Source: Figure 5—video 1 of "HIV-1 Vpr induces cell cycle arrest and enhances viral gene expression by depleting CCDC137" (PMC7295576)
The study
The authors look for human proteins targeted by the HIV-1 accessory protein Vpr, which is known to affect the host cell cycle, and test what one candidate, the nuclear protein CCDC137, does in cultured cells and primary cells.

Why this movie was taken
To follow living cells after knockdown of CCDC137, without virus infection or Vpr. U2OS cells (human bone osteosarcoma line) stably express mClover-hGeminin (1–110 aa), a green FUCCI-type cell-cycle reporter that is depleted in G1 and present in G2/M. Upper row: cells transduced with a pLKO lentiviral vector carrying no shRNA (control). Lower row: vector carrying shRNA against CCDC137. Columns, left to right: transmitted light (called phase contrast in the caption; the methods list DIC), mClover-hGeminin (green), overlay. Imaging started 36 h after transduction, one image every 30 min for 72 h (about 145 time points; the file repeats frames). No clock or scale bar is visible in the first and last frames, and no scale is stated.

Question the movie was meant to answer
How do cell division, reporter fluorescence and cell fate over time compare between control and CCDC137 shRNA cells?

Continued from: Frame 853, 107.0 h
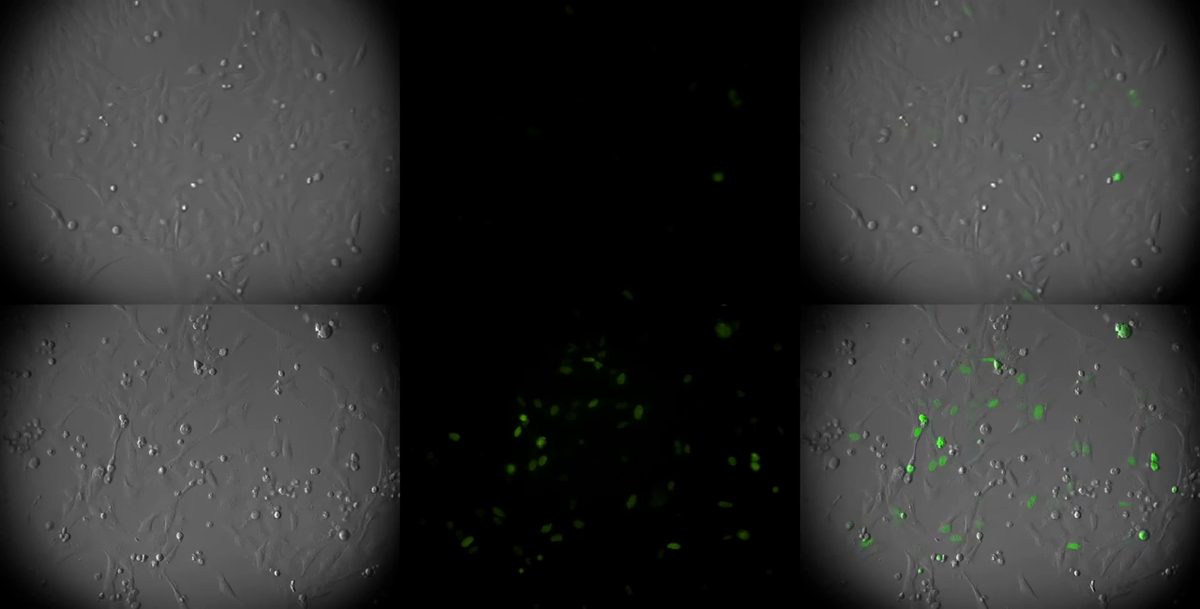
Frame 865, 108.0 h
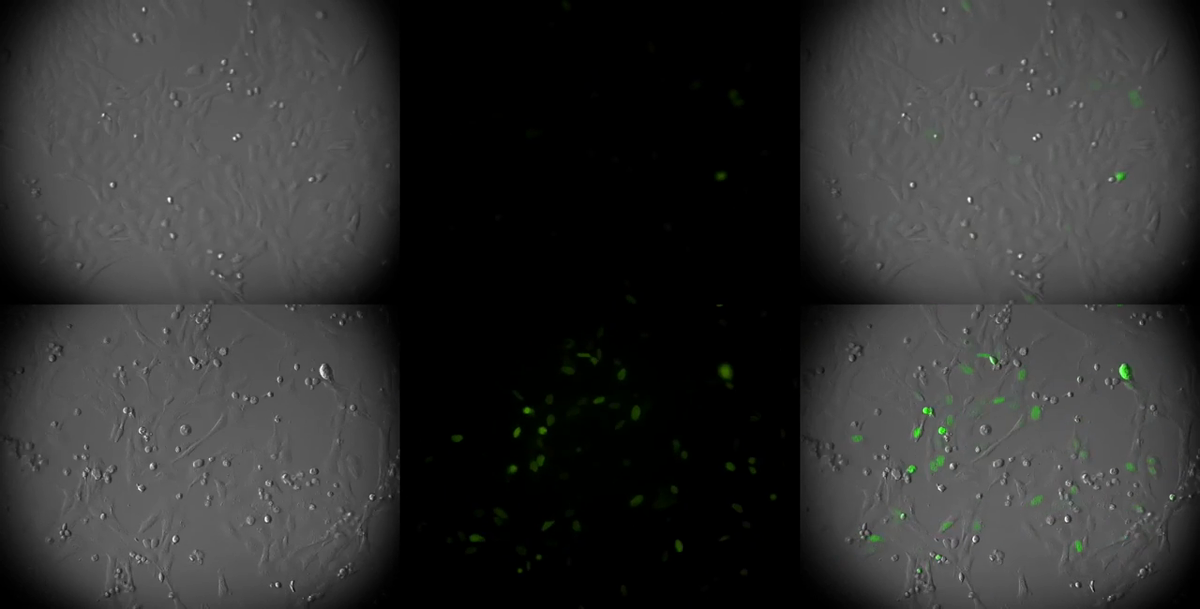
Knockdown cells that commit to mitosis can still finish quickly. Two dim, attached geminin-positive nuclei, one in the upper right and one near the lower edge, give way to rounded, positive cells at 107.5 h, and both signals are gone by 108.0 h, with the lower cell now a dividing pair. APC/C probably switched on in both. A lower-right cell is slower: round and positive since about 104 h, it is elongated and dimmer at 107.5 h and has lost its signal by 108.0 h, a mitosis of more than three hours.

The right-edge cell's two daughters respread side by side by 107.5 h, and their combined reporter falls to about a quarter of its level before division by 108.0 h. APC/C is therefore working, and the remaining signal may reflect how much geminin this cell had stored. The large lumpy cell becomes smooth and teardrop-shaped with an attached tail, keeping its geminin. It has not divided, so its blebbing was not yet terminal. Three rounded cells left of centre also stay positive, suggesting mitotic delay or death.

In the control, several large rounded cells disappear, probably as reporter-poor daughters form and respread, while the compact positive cell persists.

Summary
Cycling U2OS cells build up geminin(1–110) through S/G2, and APC/C destroys it at mitotic exit. At 36 h both wells hold mostly attached cells with few positive nuclei, and both divide quickly through about 50 h. Control cells then keep rounding, pairing and respreading, so their sparse field becomes densely covered by 108 h, with a few gaps and usually fewer than about 15 positive nuclei.

In the knockdown well about 50 nuclei are positive by 53 h, and 50–80 stay visible to 108 h. One neighbouring group holds its reporter from 49 h to about 66 h before reaching mitosis, and one crawling cell stays positive and attached from about 74 to 106 h before dividing. The delay is leaky, because individual cells still round up and clear the reporter, often within an hour. From about 66 h others stay round and positive for hours: two for four hours or more (66–71 h), one for about six (78–84 h). Rounded, positive objects that last 1.5 h or longer rise from about 2 of 29 starting before 54 h to 34 of 93 starting after 90 h; these include dying cells. Some nuclei condense with reporter intact. Refractile bodies increase from about 12 to nearly 130, against 7 to 36 in the control; some are mitotic cells or daughters, but persistent clusters are probably apoptotic. The knockdown field starts denser yet ends with wide open areas.

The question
The movie answers this well for one field per condition. Control cells divide repeatedly, stay mostly geminin-low and cover the dish (60, 83.5, 108 h). Knockdown cells remain geminin-positive for longer, divide unevenly, increasingly linger in mitosis, and accumulate probable death (60, 83.5, 96, 108 h). This supports a leaky S/G2 delay followed by late division, slow mitosis or death, but not a complete arrest. Geminin alone cannot separate S from G2. In the study's companion movie, knockdown cells that were also infected with Vpr-less virus show the same contrast with cells lacking the shRNA.

Unequal starting density, fluctuating haze confined to the knockdown row, control cells dividing with little visible reporter, and some slow or dying control cells limit firm counts; two control nuclei stayed positive for roughly 14 and 22 h before dividing. Without rescue or a second shRNA here, the movie cannot exclude off-target effects.

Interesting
1. Many delayed knockdown cells clear geminin quickly once rounded (82–84, 107–108 h), whereas others stall in mitosis. The main delay may precede mitosis, with DNA damage or incomplete replication carried into it by some cells. HeLa cells expressing Vpr also hold G2 for a day or more and then show long mitotic rounding, missegregation or death (PMC3899331), so the sequence here resembles that of Vpr. I am fairly confident of the two behaviours, but the cause is a guess. A PCNA and histone reporter, γH2AX staining, and ATR, Wee1 or Mps1 inhibition would test it.

2. Long-positive knockdown nuclei often lie next to each other. They may be sisters inheriting similar knockdown or damage, or simply neighbours in crowded patches. Confidence is low. Lineage tracking with single-cell CCDC137 measurement would separate these.

3. One knockdown cell that was round for about six hours split into an irregular chain of lobes (84 h), and one nucleus was unusually large (97–106 h). Abnormal or failed division after delay could raise DNA content. A control cell also gave three rounded bodies at 66.5 h, so this aneuploid tumour line may have a background of multipolar division. Confidence is low at this resolution. Higher-magnification imaging with membrane and DNA markers, plus DNA-content cytometry, would test it.

